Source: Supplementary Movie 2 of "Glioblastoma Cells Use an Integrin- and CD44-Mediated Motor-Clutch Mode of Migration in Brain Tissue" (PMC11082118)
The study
The authors plate human glioblastoma cells on 300 µm living slices of normal mouse brain, let them enter the tissue overnight, and film them to test competing models of how cells generate force to migrate.

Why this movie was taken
It is one of the examples used to look at mechanical interaction between a migrating cell and blood vessels. The cells are GBM44, a low-passage patient-derived xenograft line; no drug treatment is mentioned. Green: the tumour cells (probably a green membrane dye; the paper uses either this or GFP-actin). Magenta: fluorescent isolectin B4, added to label vasculature; the authors note for other movies that microglia also appear in magenta. Single panel, 20x confocal, maximum projection of several planes 10 µm apart, one frame every 10 min, printed clock 0 to 380 min. Scale bar 50 µm.

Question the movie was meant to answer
As a tumour cell moves in the slice, does the nearby vasculature move or deform, and if so in which direction relative to the cell?

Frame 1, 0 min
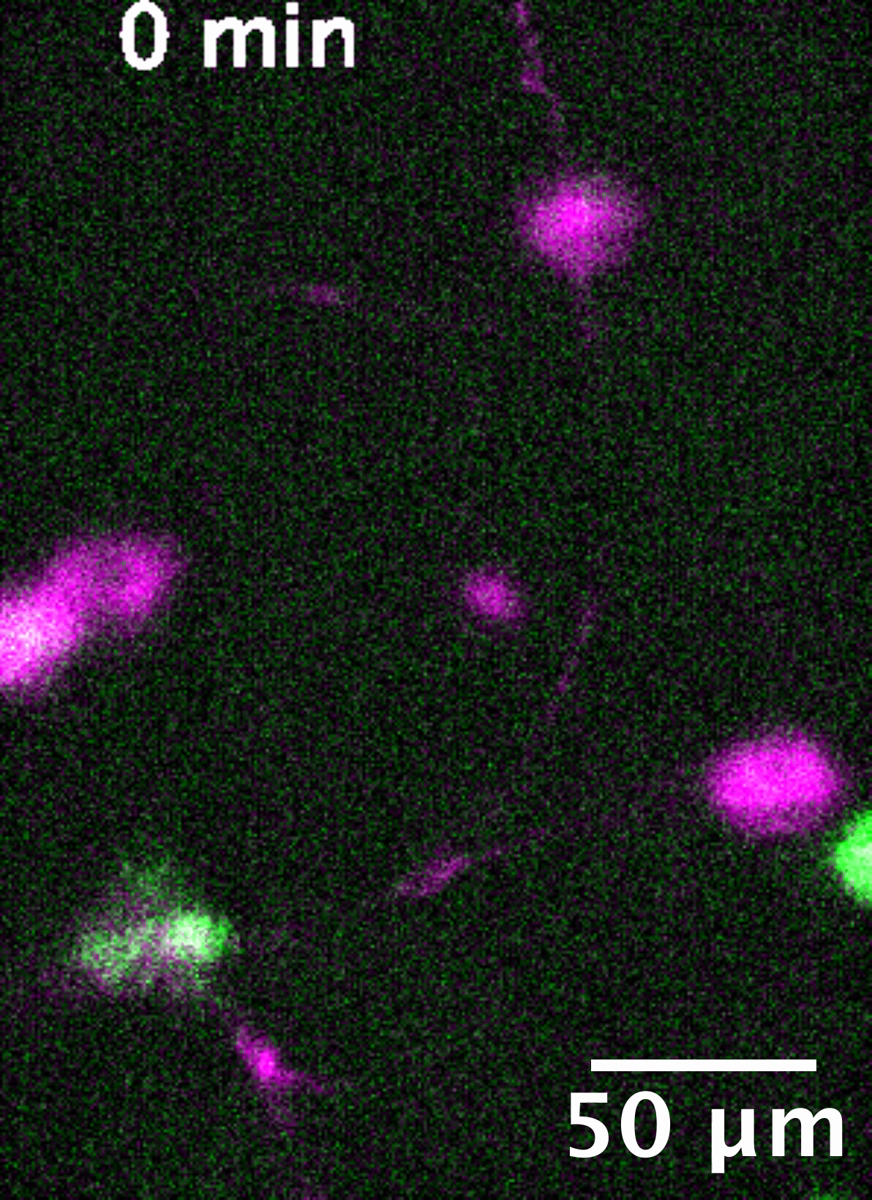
Human glioblastoma cells have entered living mouse brain, where they must squeeze through a dense meshwork of neural processes and often follow blood vessels. In general, a cell can advance by gripping its surroundings through adhesions and pulling with actomyosin, which should draw nearby structures toward it, or by swelling or pushing forward, which should displace them away. The vessels, held by basement membrane and surrounding tissue, therefore serve as built-in strain markers: the direction in which they move reports the direction of force.

At the start, the main tumour cell has a compact, bright body and fainter, diffuse material beside it, perhaps a broad process or a part of the cell at another depth. Signal in the isolectin channel overlaps it, but a second tumour cell, beside a rounded isolectin-positive body at the opposite edge, shows this too, so it may be spillover or label taken up rather than a vessel or microglial cell lying against it. One thick isolectin-positive segment starts close below the main cell and another lies ahead of it, joined to thin lines that are probably capillary. The compact bodies, some with fine extensions, could be microglia or vessels seen end-on. One frame gives resting positions only, so neither migration nor pulling can be judged yet.

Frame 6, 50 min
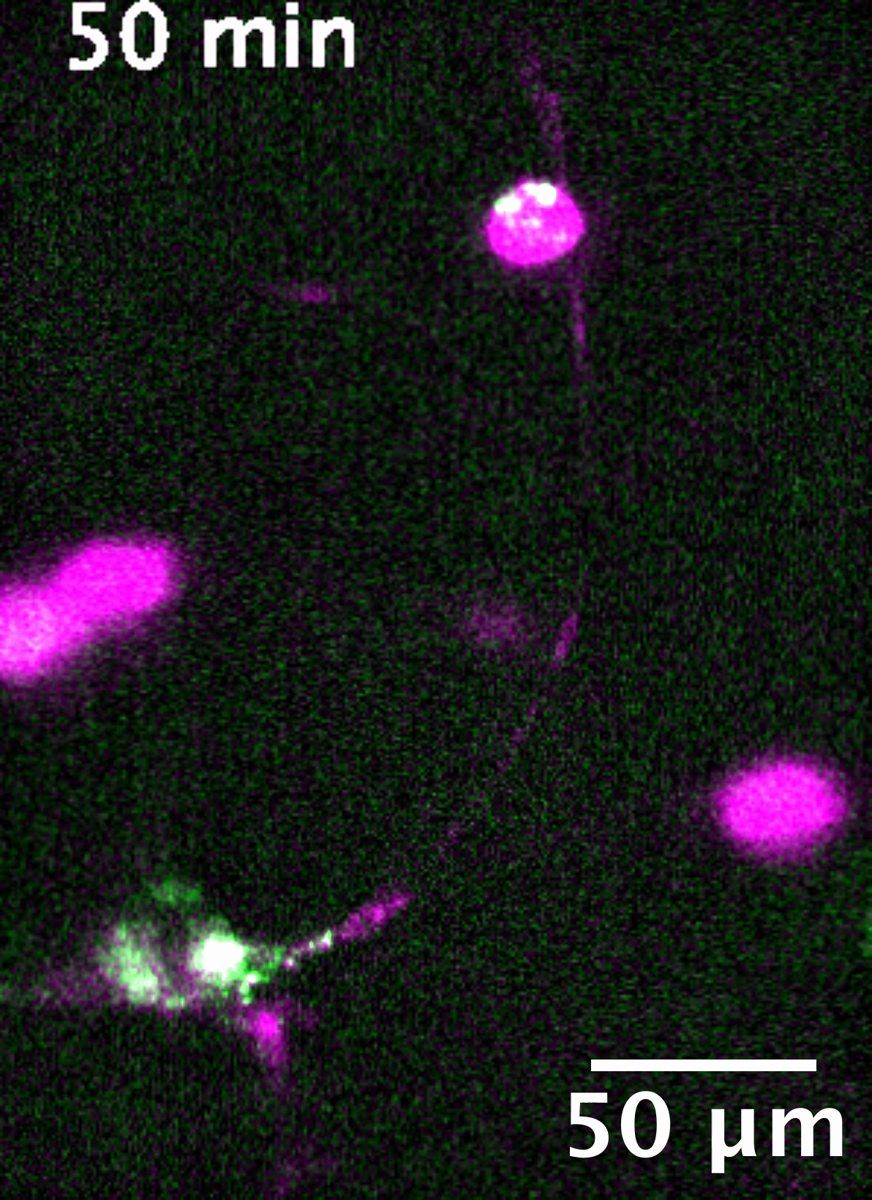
The tumour cell now appears to be pulling on its surroundings. The isolectin-positive segment ahead of it slides about 17 µm toward the cell, some 11 µm of it by 30 min, while the segment below shifts several µm up toward it, mostly in the first 20 to 30 min. Because they converge from different sides, and the large isolectin-positive mass to the left hardly moves, uniform drift cannot explain this. The arc continuing from the first segment moves less farther away, as expected for tension passed along a capillary, although the isolectin-positive body to the right also shifts slightly, so some slice movement may contribute.

By 20 min a thin isolectin-positive thread already joins the segment to the cell, so the cell probably held this capillary from early on. Tumour-dye puncta appear at the segment's near end by 30 min, and a beaded process bridges to it at 50 min, as expected if adherent protrusions grip the capillary and actomyosin shortens them. The cell body advances only several µm.

The uppermost round body glides about 10 µm off its capillary line and contains tumour-dye inclusions from 10 min onward, so it is probably a microglial cell or macrophage that has taken up tumour membrane or debris, rather than a vessel seen end-on.

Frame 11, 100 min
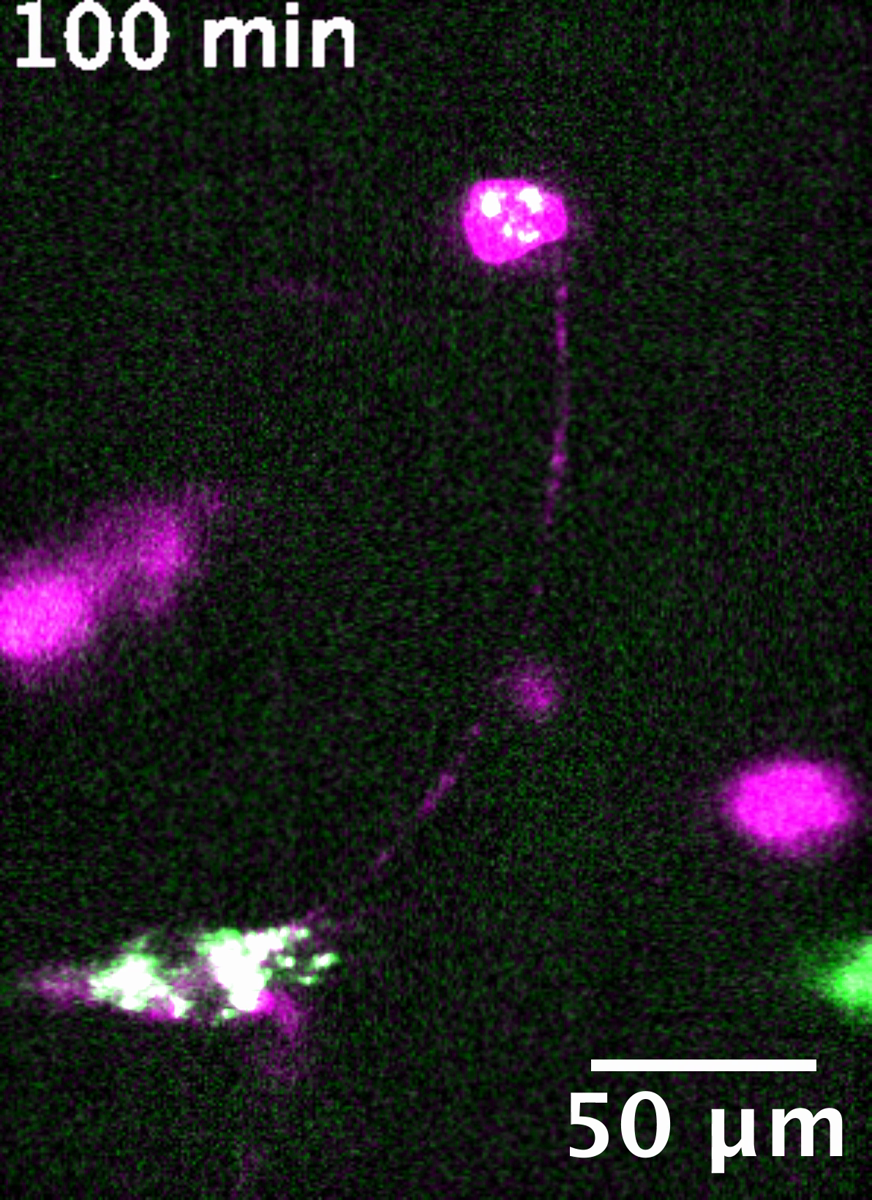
The tumour cell is now reeling in the capillary, and the pull reaches far along it. The thick near segment travels about 20 µm and meets the cell body by 70 to 80 min as the beaded link shortens, then is hard to separate from the cell. Faint isolectin-positive patches farther along the arc slide roughly 40 µm toward the cell, and those in the upper part about 25 µm, while the arc flattens inward like a string drawn tight.

The cell body advances only about 6 µm, so it moves the vessel far more than itself, which argues against pushing. The isolectin-positive body to the right barely moves, weakening slice drift as an explanation. Retraction of adherent protrusions by actomyosin is the probable motor; such lengthwise sliding suggests a loosely anchored or cut capillary, though changing depth could mimic some movement.

The uppermost round body stays nearly put as the capillary slides past, supporting its being a separate cell. The fainter middle body shifts onto the line, perhaps carried by it.

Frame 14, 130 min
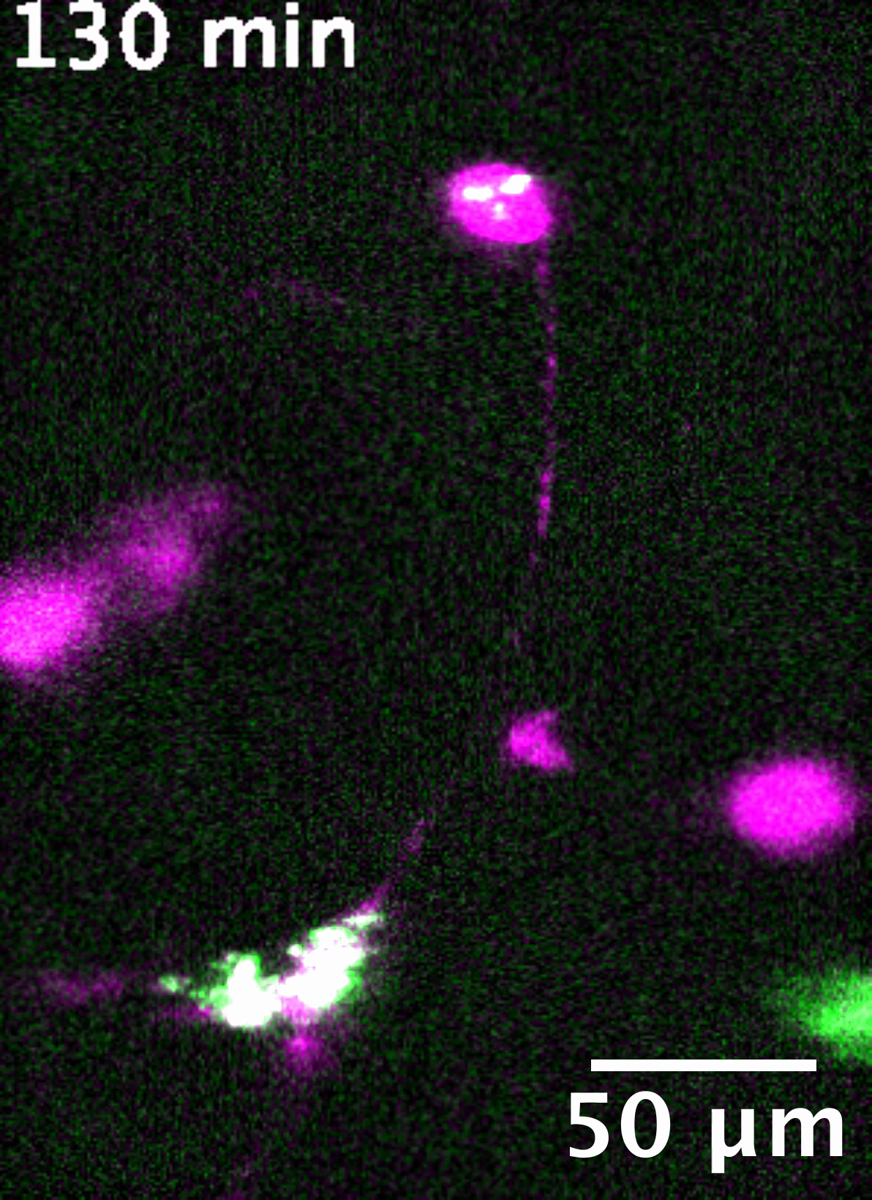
The tumour cell now converts its pull into movement of its own body. Until 100 min it mostly drew the capillary in, but now its front half advances almost 20 µm and its rear half somewhat more, mainly after 110 min. The trailing edge pulls away from a faint isolectin-positive strand behind it, which stays put. Two forward prongs resolve into one tapered tip along the capillary, as if that protrusion became the dominant grip.

The capillary still slides toward the cell, but more slowly: a patch near the tip moves about 12 µm and patches in the upper part nearly as far, about 9 µm, with half or more of this in the first 10 min. The near and far parts thus move almost together, like a strand already drawn tight. This fits a motor-clutch pull: as the capillary resists, the same actomyosin contraction probably hauls the body forward and the rear detaches. Vessel motion toward an advancing cell again argues against pushing.

The middle body moves about 10 µm in the same direction, probably carried by the capillary or surrounding tissue; its sharpening suggests a depth change too.

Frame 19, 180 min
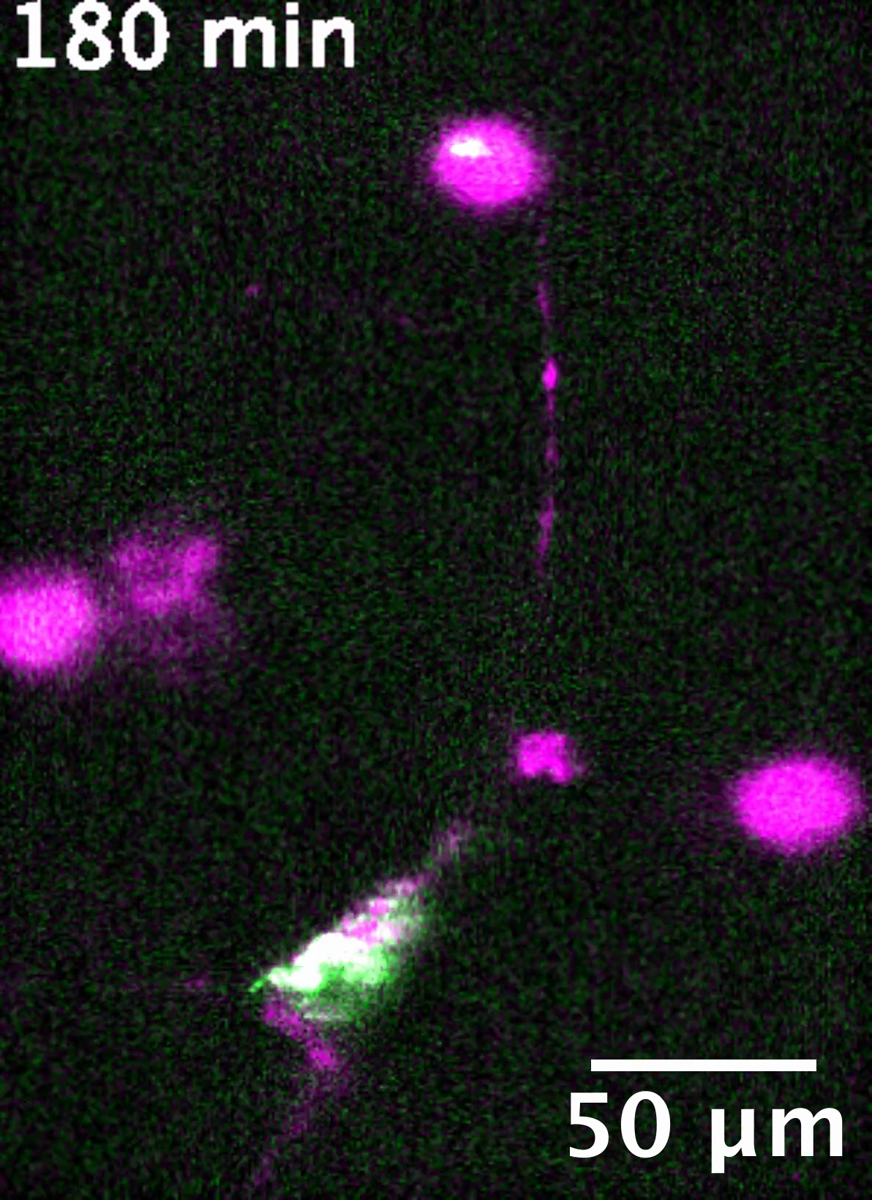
The tumour cell moves in a stop-and-go cycle. Until 160 to 170 min its front half gains little ground while its narrow waist deepens and its rear half lags. By 180 min the rear has joined the front in one wedge, with the trailing edge jumping roughly 13 µm in the last 10 min. Dye puncta still reached toward the strand behind the cell at 150 to 160 min, so the rear release I described earlier was only partial. Probably tension built against this rear grip until it failed, letting actomyosin haul the rear in.

The capillary yields little: its lower visible patch slides about 5 to 8 µm toward the cell. A bright spot above it travels farther, so it may be a separate object or changing label. The segment below kinks slightly in the cell's direction of travel, as if dragged.

The uppermost round body creeps about 10 µm the opposite way, supporting independent motility. The second tumour cell leaves view by 160 min.

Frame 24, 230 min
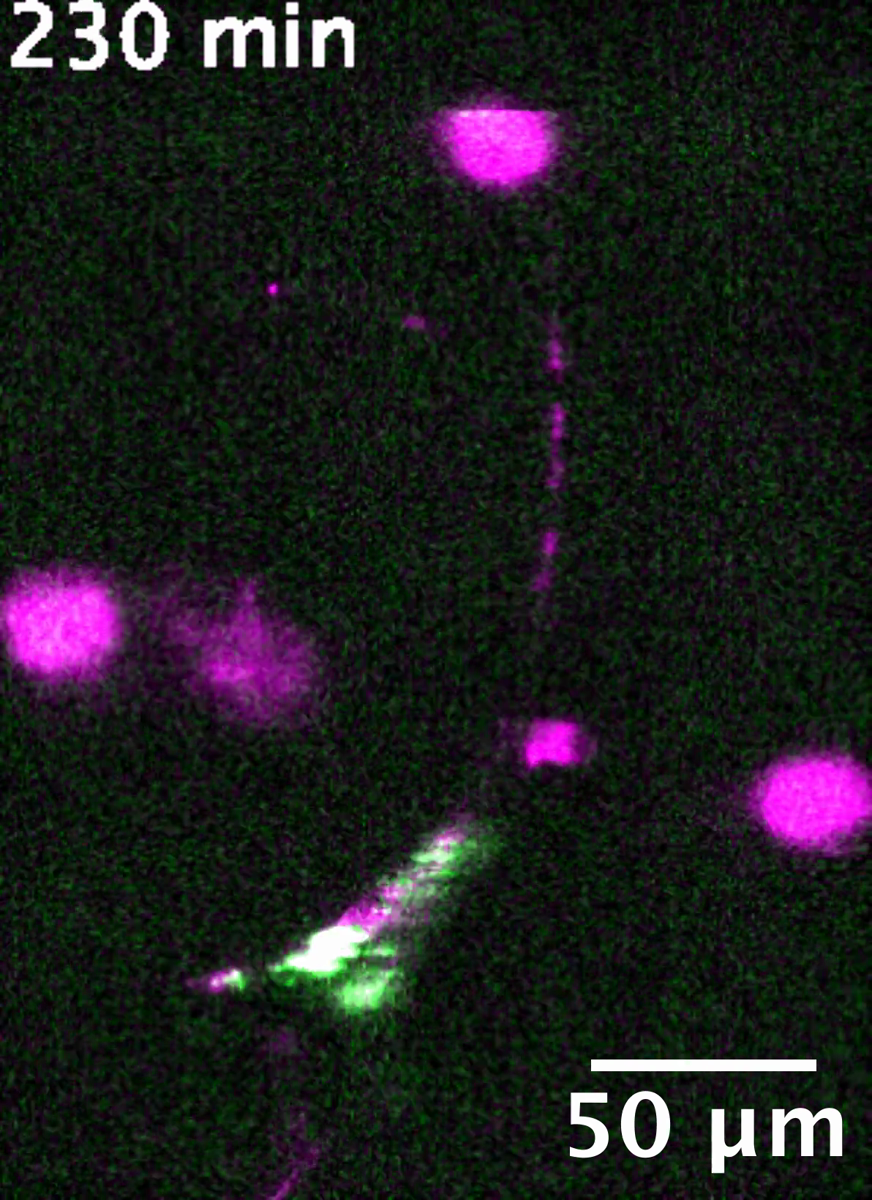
The tumour cell re-enters the extension phase of its cycle: its front grows along the capillary while its rear stays anchored. Tumour dye advances almost 20 µm into the former thin leading process, mostly between 190 and 220 min, yet the bright rear mass gains little ground and splits into two lobes. A beaded tail from about 200 min reaches the strand behind, so the rear grip I thought had failed either partly survived or re-formed.

Capillary patches slide another 6 to 10 µm toward the cell, chiefly by 200 min, then nearly stall as the front lengthens. The front therefore probably still pulls, but against a taut vessel. The segment below separates from the cell and its kink relaxes away by several µm, as expected if a stretched attachment let go, though its fading suggests some depth change.

The large isolectin-positive mass to the left now reads as two bodies: a compact one that barely moves and a diffuse one whose mass shifts more than 20 µm away from it, so the diffuse one is probably a motile microglial cell and the pair need not be a vessel. A shared 3 µm shift in the last frame is drift.

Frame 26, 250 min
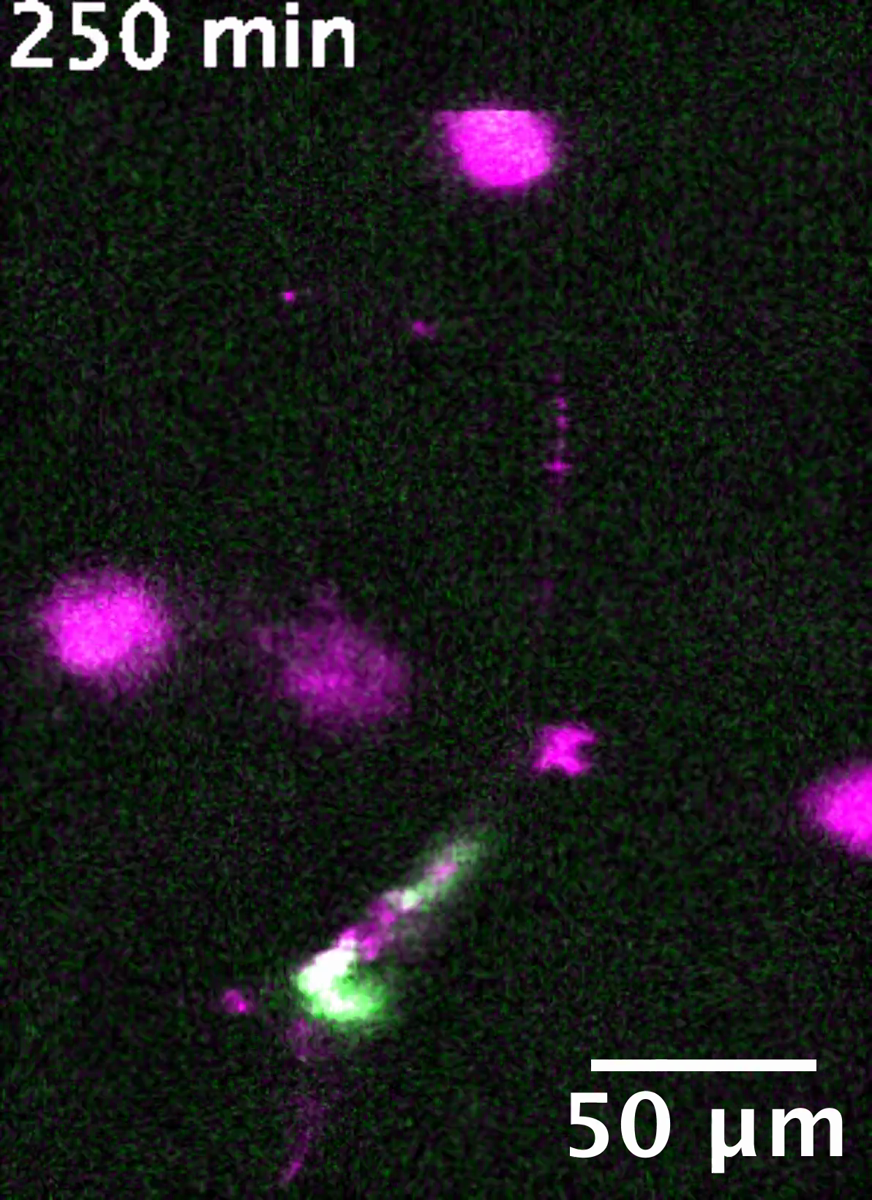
The tumour cell loses its rear grip and draws in the capillary again. Its tail thins to a thread by 240 min and is gone by 250 min, leaving the isolectin-positive remnant behind. The two rear lobes gather into one rounded body, but unlike at 180 min the release brings no advance: the front tip stays put as the leading process narrows and dims.

Faint capillary patches, keeping their spacing, slide about 10 µm toward the cell, more than the few µm of shared drift. Probably the contracting leading process is now shortening the weaker side of the system, moving the vessel rather than the body; their fading also allows some depth change.

The large left and right bodies both shift about 10 µm the same way, mostly in the first 10 min, and the diffuse body about 20 µm, while the uppermost body stays. Because they flank the tumour cell, its pull cannot easily explain this; tissue shear at another depth is likelier. None of these bodies is therefore a secure fixed reference.

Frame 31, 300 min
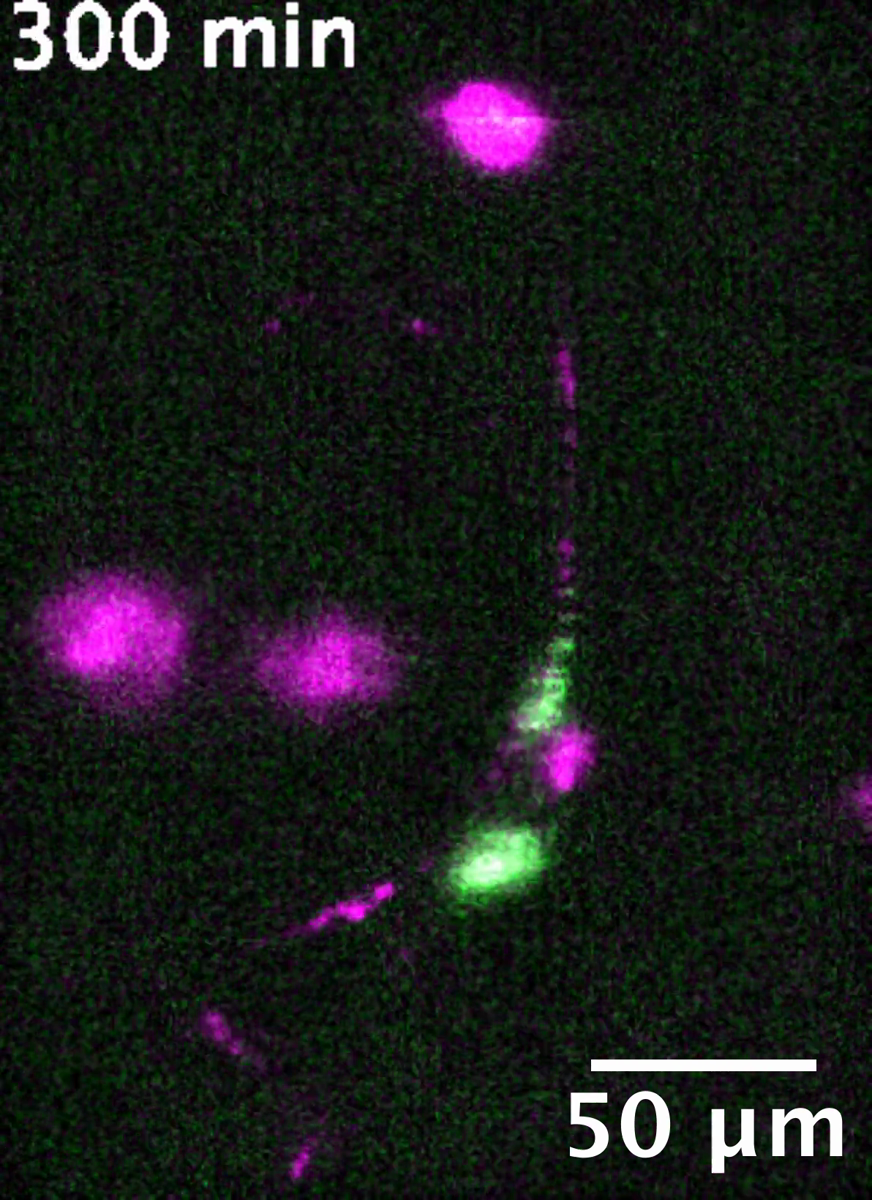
The tumour cell slips off the near part of the capillary and makes its largest advance yet, about 45 µm at both front and rear. The run starts at once: by 260 min the front tip has gained about 14 µm and the trailing edge about 20 µm, as the rear body swings aside and rounds up, exposing an isolectin-positive strand. The rear release at 250 min therefore probably did free the cell. After 270 min the rear body runs forward, closing on the front lobe from about 40 to 30 µm by 290 min, before the front stretches away again to 38 µm. This inchworm pattern across a dim waist suggests one cell with its bulk, probably the nucleus, hauled after the front.

The vessel response reverses. The segment below the cell's former position retreats about 10 µm from 260 to 290 min, and capillary patches ahead move at least 10 µm away from the cell, mainly between 270 and 290 min, while the middle body, now being passed by the front, barely shifts. The exposed strand moves only about 4 µm, partly sideways. Outward motion on both sides fits elastic recoil as a contractile grip lets go. Forward pushing could also move the patches ahead, but would not explain the retreat behind.

